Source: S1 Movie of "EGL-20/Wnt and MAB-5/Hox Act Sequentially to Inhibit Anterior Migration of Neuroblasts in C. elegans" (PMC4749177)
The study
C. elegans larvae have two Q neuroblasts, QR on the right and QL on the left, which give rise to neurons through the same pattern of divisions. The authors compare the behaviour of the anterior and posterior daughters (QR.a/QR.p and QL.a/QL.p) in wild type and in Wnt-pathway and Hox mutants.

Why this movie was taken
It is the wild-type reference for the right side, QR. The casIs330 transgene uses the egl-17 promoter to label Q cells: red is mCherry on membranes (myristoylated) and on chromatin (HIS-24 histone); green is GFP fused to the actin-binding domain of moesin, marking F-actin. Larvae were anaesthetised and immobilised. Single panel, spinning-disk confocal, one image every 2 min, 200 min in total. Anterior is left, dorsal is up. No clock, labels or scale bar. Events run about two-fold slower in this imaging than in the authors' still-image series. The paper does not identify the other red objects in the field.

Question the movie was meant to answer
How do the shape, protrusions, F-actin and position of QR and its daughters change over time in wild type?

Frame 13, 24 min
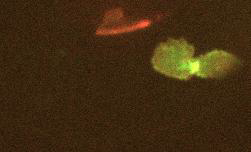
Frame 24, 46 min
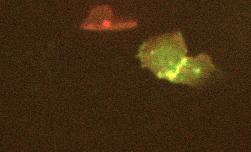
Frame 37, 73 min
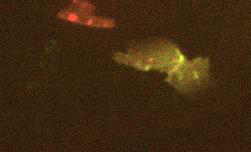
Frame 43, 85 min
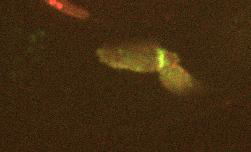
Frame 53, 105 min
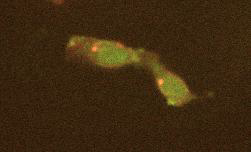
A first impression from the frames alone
The sisters' contact loses its F-actin before they let go, and F-actin then gathers a second time at QR.a's rear. Seen: the F-actin-rich interface widens after cytokinesis (28-51 min), frays into a mesh (57-63), and re-forms as a compact plate curved around QR.a's rear (85-97). It fades sharply by 101 min while the cells are still broadly joined. F-actin then reappears at QR.a's tapered rear at 107 min, as the link thins to a thread (113). Established: cytokinetic ring F-actin normally disassembles soon after furrowing, and rear actomyosin drives retraction in many migrating cells. Inference: release may take two steps, with dismantling of a junction or one-sided rear cortex followed by a separate retraction pulse in QR.a. The order of F-actin loss, neck thinning and rear F-actin suggests regulated letting-go rather than simple pulling apart. The notes describe each episode but do not join them into a sequence.

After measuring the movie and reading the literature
Sister neuroblasts lose their bright contact while parting
In one movie, the bright patch where two newborn worm neuroblasts touch fades within about eight minutes as they begin to pull apart and briefly returns as a small spot before the last thread breaks; actin and membrane labels fade together, so the fade may simply be the contact shrinking, although the spot's first frame looks actin-rich.

QR divides at about 18 min, and its daughters stay pressed together before migrating apart. The first reader saw contact F-actin spread, fray, re-form as a plate, vanish while the cells were still broadly joined, and gather again at QR.a's rear, and proposed a two-step release. The tests that proposal needs (z-stack, myosin or adhesion marker, separately labelled sisters, a second animal) cannot be run here; everything below is one release in one animal.

The late part is in the pixels. Contact green falls from 211 at 97 min to 92 at 105, returns to 145-153 at 107-109, and falls to 96 by 115 as the link thins to a thread, whichever measuring radius is used. Focus drifts, but the contact is dim in both a shallow plane (101-103 min) and a body plane (105 min), having been bright in both kinds earlier; body signal is steady across the first drop. Focus remains a partial rival, especially for the rebound, which barely exceeds a plane-driven jump at 87-89 min.

Three parts of the description need changing. The fraying is a dip at 55-61 min that recovers by 63-67. The neck narrows with the loss, from 18.5 px at 95 min to 11.5 px at 99, so the contact does not clearly empty first; a stalk then lasts about 12 min. The second gathering is about one fifth of the earlier excess and lies where QR.a meets QR.p's protrusion, so its owner is unknown.

The membrane label is the informative control. After allowing for leak between colours in both directions, actin falls 55-57% and membrane 54-56% during the fade. Actin-selective dismantling predicts green lost from a persisting membrane contact, and this is not seen. The simplest inference is that apposed membranes and cortices peel apart as QR.a lengthens. Two measurements go against a purely geometric account: the contact holds more actin per membrane than nearby cortex, and at 107 min actin rises 65% against 13-36% for membrane, in a single frame. Nor can joint loss show which causes which. In S2, one QL pair that never parts keeps a bright interior band from 18 to 246 min, consistent but not a test of release.

The source paper shows contact F-actin at 40 and 80 min and separated sisters at 120 min, and counts separation in 20 animals per time point without plotting actin; the passages read do not describe the sequence. The nearest opened work is haemocyte separation (PMC4398973). What is left is a one-animal timing description; regulated release is unproven, not disproved.

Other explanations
1. Regulated two-step release: dismantling, then a retraction pulse in QR.a (about 18%). FOR: abrupt fade; second spot actin-led at 107 min (ratio 0.85 to 1.03, or 1.72 to 2.51), then a thread. AGAINST: fade is not actin-selective; narrowing is simultaneous; actin-led in one frame only, which movement between channel exposures could mimic (inference); spot cannot be assigned to QR.a; n=1.
2. Focus: plate at another depth after 97 min and the 107 min spot the same plate (about 15% as main cause; some contribution likely). FOR: planes shift at 85-87 and 99-103 min; jump of 45 units at 87-89 against rebound of 53. AGAINST: dim in both a shallow and a body plane, bright in both earlier; body signal steady at 97-99 min. Needs z-stack.
3. Midbody or cytokinetic bridge as last link (about 5%). FOR: a bead in the thread at 115 min. AGAINST: about 90 min after furrowing; no marker.
4. Bleaching: rejected; body green is steady at 97-99 min and the contact rebounds.
5. Channel leak as sole reason labels agree: rejected for the fade (membrane falls 54-56% after unmixing).

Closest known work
Nearest opened outside the source: PMC4398973 (passages). Colliding fly haemocytes couple actin networks, build an actin fibre, and lose it upon separation with rapid lamella retraction. Same: an actin structure tied to a contact and lost as cells part. Differs: non-sister cells, lamella fibre, seconds to minutes, tension measured.
PMC4749177 (source, opened): same cells and movie; furrow actin and separation, not this sequence.
PMC8885824 (opened, passages): Q.p division with F-actin and membrane reporters; a disrupted Wnt gradient impairs migration and leaves QR.a and QR.p in contact. Does not, in passages read, follow contact actin through release.
PMC12533845 (opened, passages): QL.a passing over QL.p; no contact actin in passages read.
PMC4610218 (opened, passages): endothelial sisters' bridge thickens to a junction; they stay joined.
PMC5863766 (opened, passages): Dictyostelium rear retraction with rear myosin; not sisters.
PMC5702049, PMC10908825, PMC5331220: search results only, not opened.
Left as new: the timing in one QR pair of joint contact fade, about 12 min stalk and small second spot.

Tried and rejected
Dividing by QR.a body signal to correct focus: misleading in shallow planes (ratios 3.6-4.3 at 85-87 min). Registration correlation to match planes: uninformative, 0.49-0.85 with one failed alignment. Nucleus-to-nucleus distance: hand-picked, replaced by pair length. Early widening intensity: clipped. Red-to-green correction alone: insufficient, since green also leaks into red, so two-way unmixing over a range was run; it kept the joint fade but revealed the actin-led frame at 107 min. S2 as release control: contains no release, contact is a proxy (brightest interior 15%), display brightness varies. Bleaching: rejected.

